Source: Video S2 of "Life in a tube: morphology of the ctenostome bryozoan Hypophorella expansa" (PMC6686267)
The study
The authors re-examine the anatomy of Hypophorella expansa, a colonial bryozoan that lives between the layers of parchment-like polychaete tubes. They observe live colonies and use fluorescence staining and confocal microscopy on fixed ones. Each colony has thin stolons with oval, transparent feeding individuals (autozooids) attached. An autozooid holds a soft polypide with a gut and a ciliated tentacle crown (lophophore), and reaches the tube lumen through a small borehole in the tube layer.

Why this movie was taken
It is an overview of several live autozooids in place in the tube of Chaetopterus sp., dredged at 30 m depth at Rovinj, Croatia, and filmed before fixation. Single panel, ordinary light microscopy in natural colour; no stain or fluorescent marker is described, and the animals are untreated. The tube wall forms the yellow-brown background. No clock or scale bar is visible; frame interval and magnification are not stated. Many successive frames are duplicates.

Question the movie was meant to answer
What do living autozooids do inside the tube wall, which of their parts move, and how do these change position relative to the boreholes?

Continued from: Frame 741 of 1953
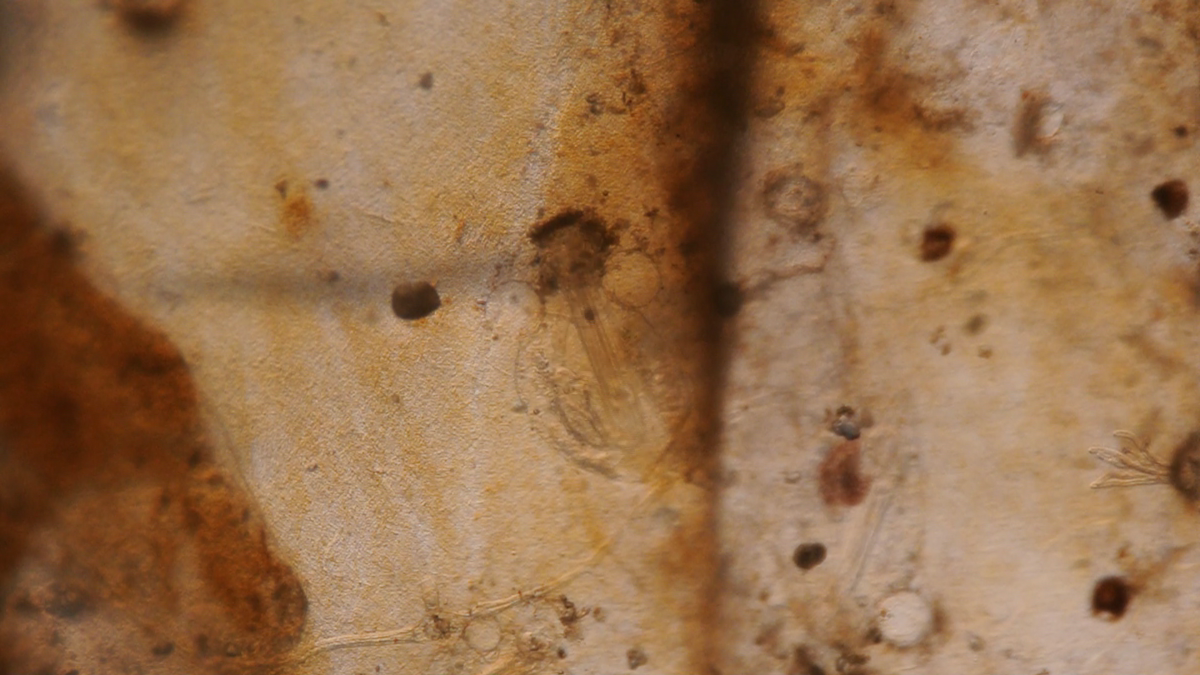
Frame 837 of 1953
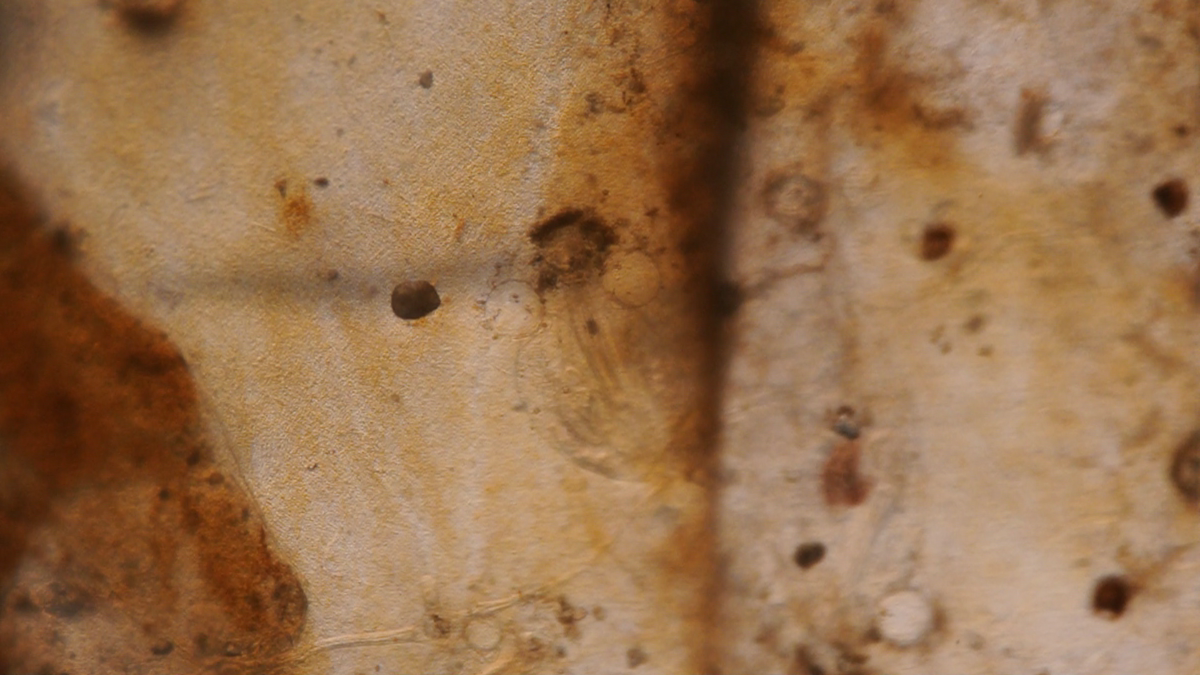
The neighbouring zooid now withdraws too, beginning only a few frames after the central one. The first step is abrupt: about half the exposed crown vanishes within four frames, and by eight only a short tuft of bunched tips remains. After a pause, a second quick step leaves bare tips at the borehole, which fade from view by the end. Successive partial contractions of the retractors could produce this. A shared disturbance or a signal between zooids is possible, but the third polypide does not jerk when the two crowns go in, so any stimulus was not answered by all.

The central polypide stays inside but is not at rest. The dark body, tentacle bundle and gut folds creep outward together, jerk inward, creep outward again, and jerk inward once more at the end, by about one and then one and a half lengths of the dark body. The slow phase would fit rising coelomic pressure or retractor relaxation, and the jerks brief retractor contractions that cut short each advance. Since the dark body rides with the polypide, it probably lies inside the zooid.

The last jerk nearly coincides with the loss of the neighbour's tips, but focus softens then, so that timing is uncertain.

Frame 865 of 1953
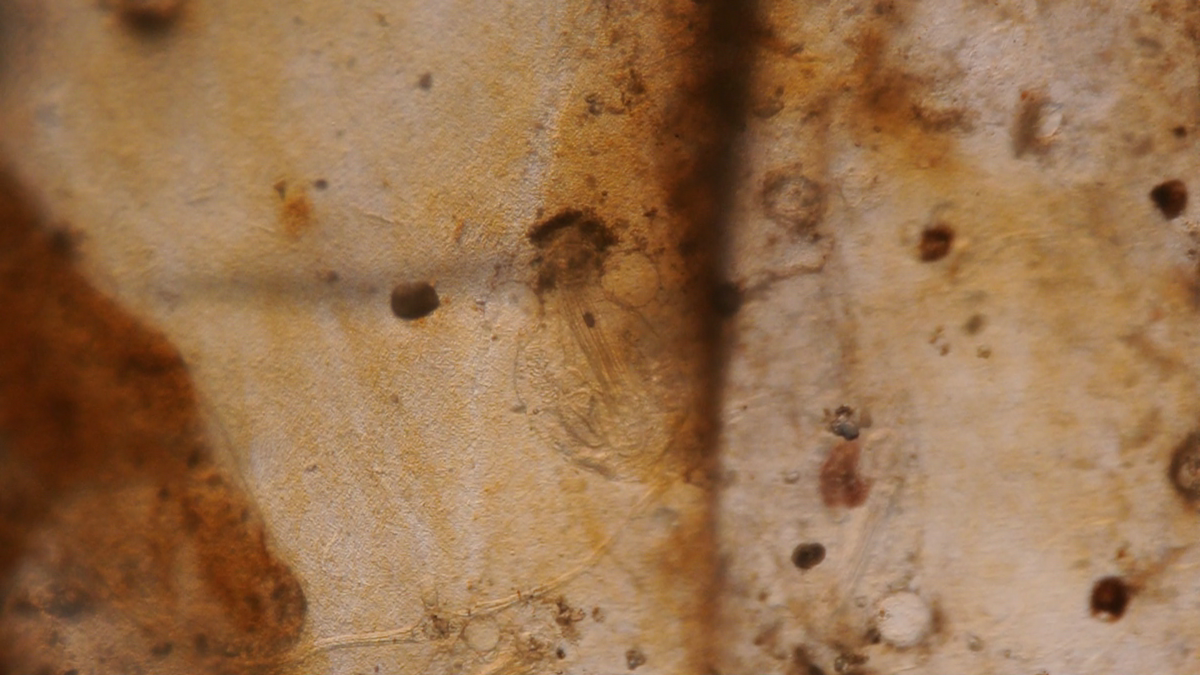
Both zooids remain withdrawn. The central polypide makes only a slow advance: the small dark body and the tentacle bundle creep toward the aperture by about half the body's own length after the preceding inward jerk. Focus shifts late on, so most of the other apparent change, including the fading of one vesicle's outline, is optical.

The sharper view shows the central zooid's tentacles as a taut, nearly straight bundle of parallel rods beneath the aperture, with gut folds packed at the basal end. The tentacles therefore seem to stay straight when stowed, while the gut takes up the folding.

No crown shows at the neighbour's borehole even in better focus, strengthening the reading of a true withdrawal.

Beside the reddish gut, the pale strands resolve more clearly, running toward the clear round vesicle. This is the layout of the central zooid, with a stowed tentacle bundle leading from the aperture and the gut at the basal end, so it again supports a third retracted polypide. Its body wall is not traced.

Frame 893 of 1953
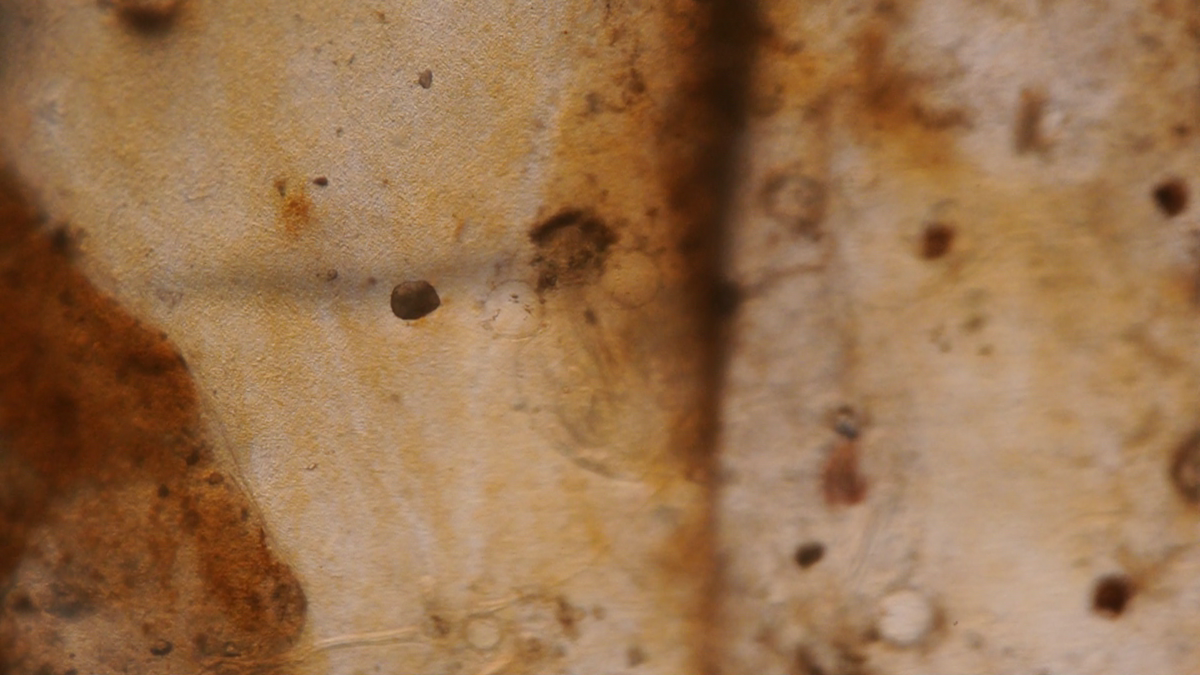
Both zooids stay withdrawn, and the polypides hardly move; the large changes come from focus passing through different depths. The central zooid's tentacle bundle and folded gut keep their arrangement until they blur, with only a trace of further outward creep, so there is no clear start of a new eversion.

The focus shift shows how the zooid is layered. Its paired vesicles return as clear, round outlines beside the aperture just as the stowed tentacles fade, so the vesicles lie nearer the level of the borehole rim than the polypide does. That placement suits the proposed spacer role, though no force on the tube layers is visible. Their unchanged size after withdrawal again gives no support to a fluid-reservoir role.

Midway, the pale strands beside the reddish body sharpen into a straight, parallel bundle much like the central zooid's stowed tentacles. With the joint movements seen earlier, this makes a retracted zooid with a food-filled gut the best reading, although the junction between bundle and gut is not resolved. The gut shows no clear reshaping here.

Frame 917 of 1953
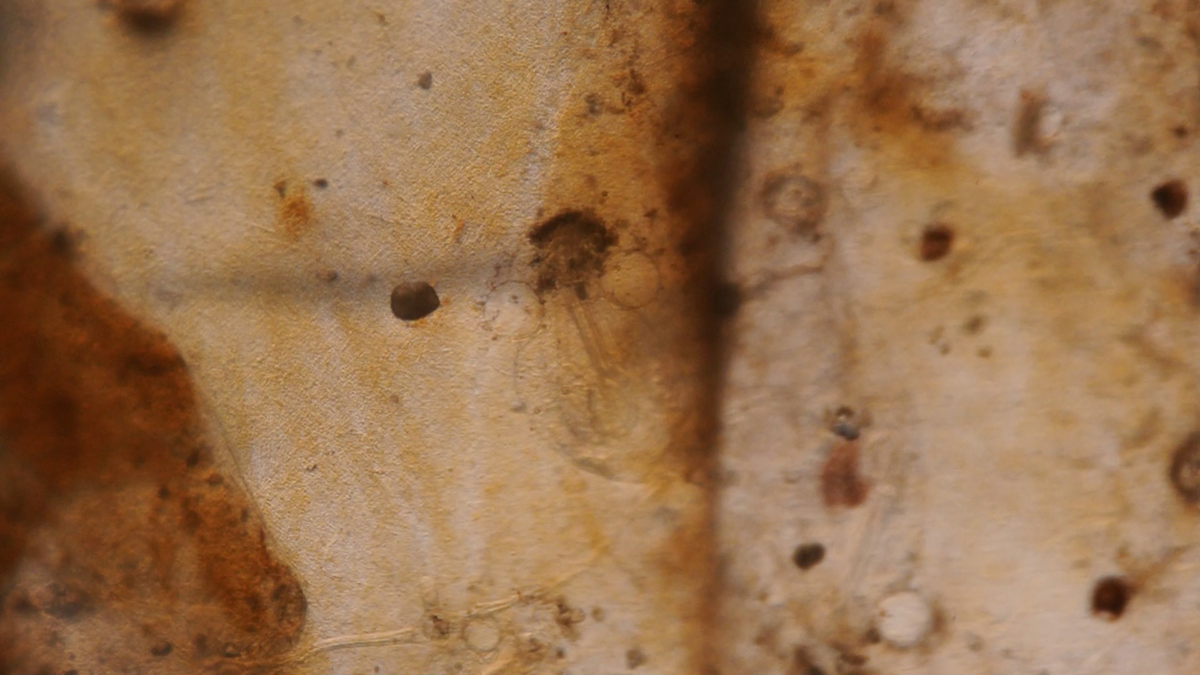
The central zooid begins to push its polypide outward again. The dark body below the aperture shifts toward the borehole by about one and a half times its own length, and the basal end of the tentacle bundle advances with it, so the whole lophophore is moving and not just a loose particle. The vesicles and rim keep their places, and bundle and dark body are displaced in the same direction, so defocus cannot explain this.

The steady advance resembles the earlier eversion, and rising coelomic pressure with relaxing retractors is the likely cause, though neither is resolved. The polypide has not yet emerged: the tentacles remain a closed, straight bundle below the aperture, gut contours are still at the basal end, and no column or crown shows beyond the rim. The dark body travelling with the tentacles again suggests that it lies among them or within the sheath.

The neighbour shows no crown, and the reddish gut sharpens without clear reshaping.

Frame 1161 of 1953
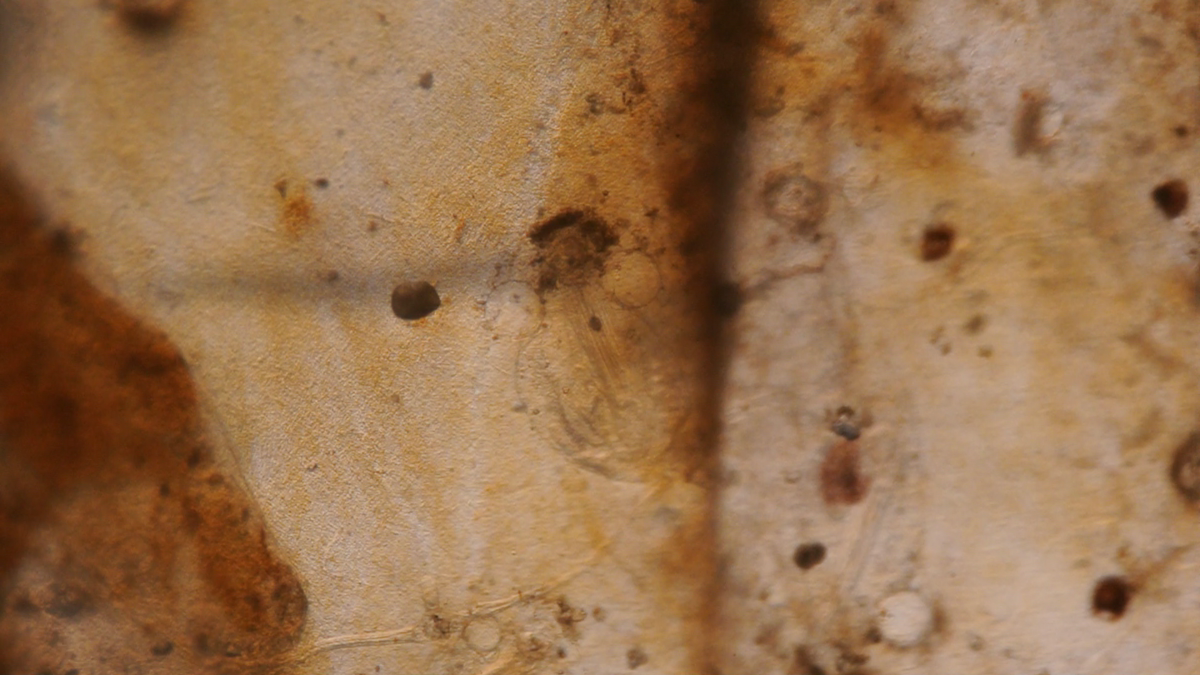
The central zooid aborts its eversion. The tentacle bundle advances a little further until the dark body reaches the edge of the aperture, then the whole polypide is drawn back: over about twenty frames the dark body, tentacles and gut folds move inward together, the dark body by about four of its own lengths. This is far slower than the snap that ended feeding, so a graded contraction of the retractor muscles is likely. The contents of the aperture are rearranged as the polypide goes in.

The polypide overshoots its resting place. It then relaxes outward, the dark body by about one and a half lengths, ever more slowly, and stays nearly still for the second half of the interval. Such a settling curve would fit the retractors letting go against an elastic, pressurised body. Coupled movement of several layers makes it nearly certain that the dark body lies inside the zooid, among the tentacles, in the sheath or in the intestine.

The vesicles do not visibly change size, and the neighbour shows no crown. Near the end the reddish gut and the strands beside it jerk away from their vesicle together, a small twitch of the third polypide that the central one does not share.

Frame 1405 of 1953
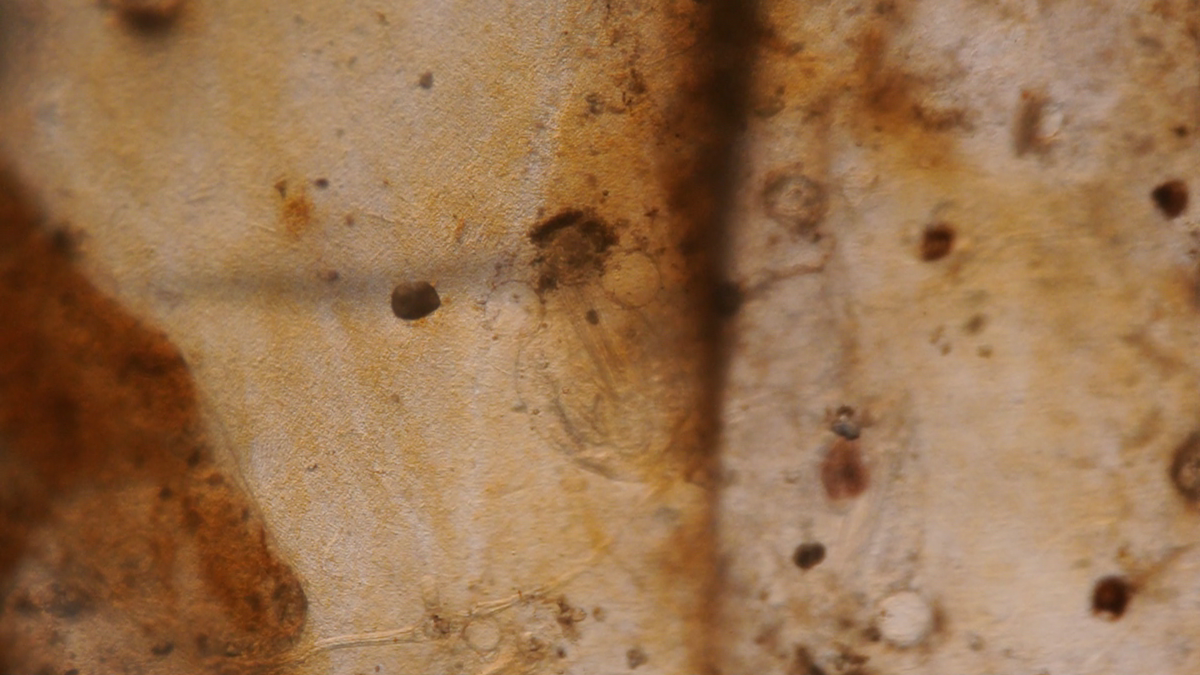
The central zooid rests in the retracted state, with no new eversion attempt over this long interval. Its tentacle bundle still runs straight from the aperture, and the gut folds remain packed at the basal end. The polypide, with the dark body, creeps toward the borehole by about half the dark body's length and then stops. That could be slow relaxation of the retractors, but it is too small to count as a start of eversion. The vesicles stay the same size, and the neighbour shows no crown.

The third polypide is more active. Early on, its reddish gut and tentacle strands jerk inward together in two small steps, and the gut changes from an elongated, notched outline to a rounder one with a dark centre. Part of this is probably the gut sliding under the granular mass and turning as it is pulled, so it need not be digestion, although squeezing of the food is also possible. Soon afterwards dark contours beside its vesicle, where its aperture probably lies, shift and darken over tens of frames, as if the folded entrance were rearranging. The central zooid does not move with it, so each polypide adjusts on its own schedule.

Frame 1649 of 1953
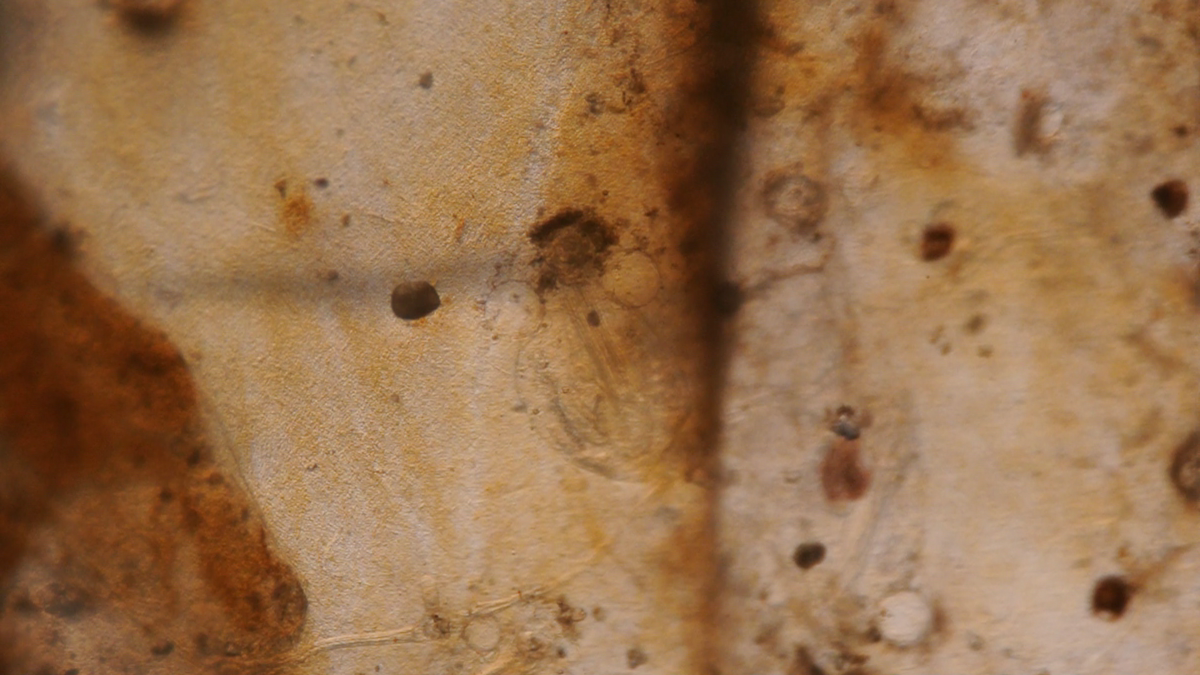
Both zooids stay withdrawn. In the central zooid, the tentacle bundle, the gut folds at the basal end and the vesicles keep their arrangement. The small dark body beside the bundle holds its place too, so its earlier creep toward the borehole did not lead to another eversion. Staying retracted probably needs little new movement once the polypide is packed away. Nothing here shows what keeps it in, and no crown appears at the neighbour's borehole.

The third polypide remains the active one. Its reddish gut keeps a full outline with a dark centre through the first half. Then, within a few frames, the strands shift, the dark contours by the vesicle clear, and an indentation opens on the gut's flank. Over the following tens of frames the gut settles slightly toward the vesicle, while the dark granular mass beside it stays still. Aperture, tentacles and gut changing together fits a small outward release of the whole polypide better than stomach squeezing alone, although the changing notch leaves room for gut muscle action as well.

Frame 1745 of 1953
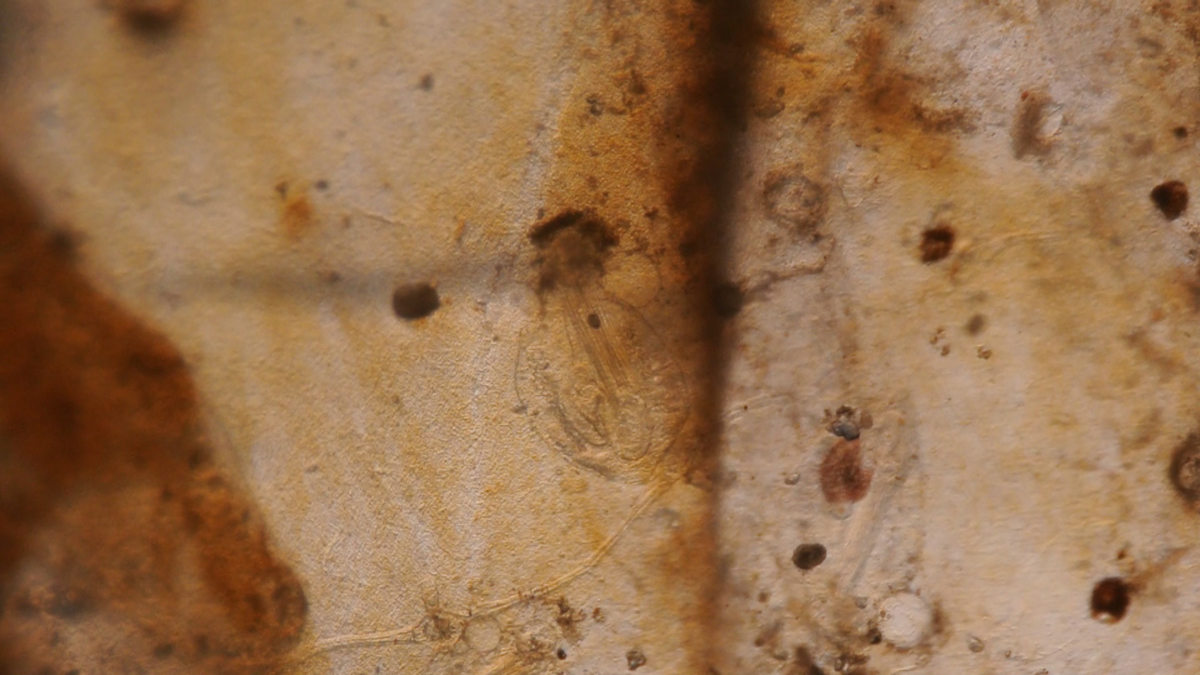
Both zooids stay withdrawn, and no polypide moves. The late change is focus dropping to the polypide's level, which reveals how the resting animal is built. The central zooid's tentacles resolve as a straight bundle of rods inside a complete oval body wall, with gut folds packed at the basal end, while the vesicles fade. This again places the vesicles at a different depth from the polypide. The small dark body sharpens along with the tentacles without shifting, so it probably lies at their depth, inside the zooid or its sheath.

A thin strand can now be followed from the neighbouring tube area toward the zooid's basal end. It is probably the stolon, which in such colonies links zooids and could carry nutrients or signals between them, although its junction with the body is not resolved. No crown shows at the neighbour's borehole. The reddish body looks crisper, but any reshaping cannot be separated from the focus change.

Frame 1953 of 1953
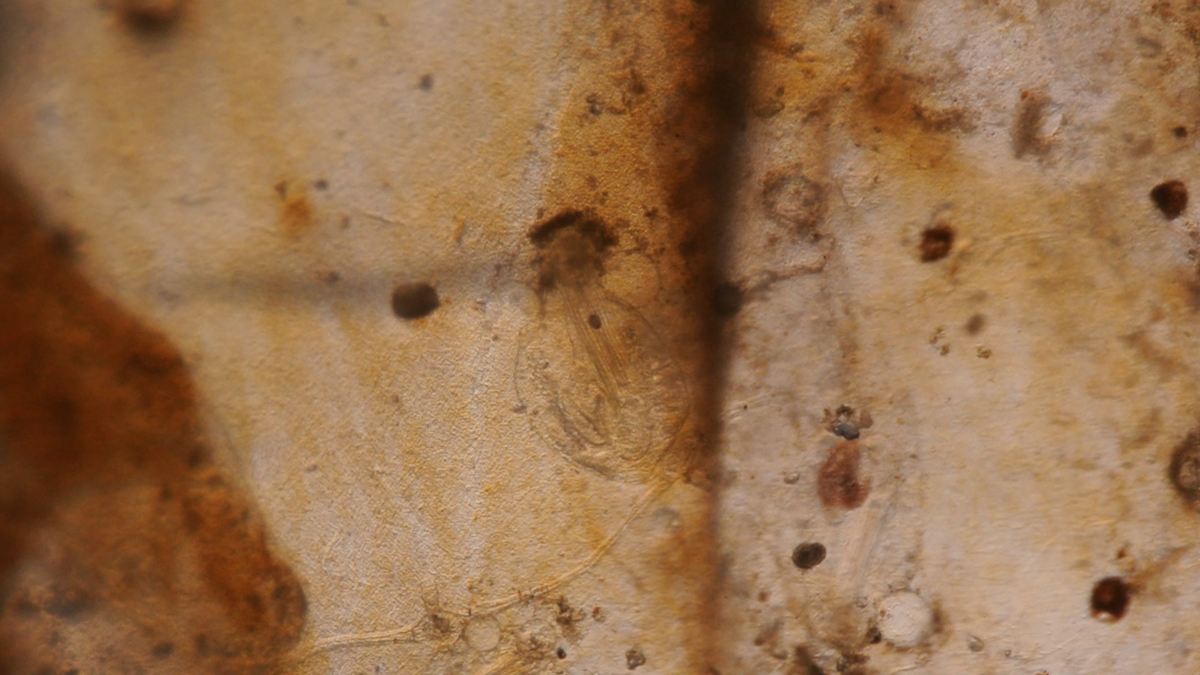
Both zooids stay withdrawn to the end. The central polypide keeps its straight tentacle bundle and basal gut folds, and the small dark body beside the bundle does not move, so no new eversion is being prepared there. Neither animal brings its crown out again after its withdrawal, which is probably caution after a disturbance or a pause in feeding; no trigger was certain.

The third polypide stirs again. It holds still for most of the interval, then in about the last thirty frames its reddish gut and the tentacle strands slide together toward the vesicle. The gut becomes longer and narrower toward the granular mass, and the flank indentation reopens lower down, so it comes back close to the shape and position it had at the very start. The granular mass and nearby borehole stay in place, so this is real movement rather than drift or defocus. A slow outward slide fits coelomic pressure rising or retractors relaxing, as in the central zooid's advances, but no crown appears and it may again be aborted. Changes within the gut outline could still include squeezing of food; the joint motion shows mainly that the gut is carried by its polypide.

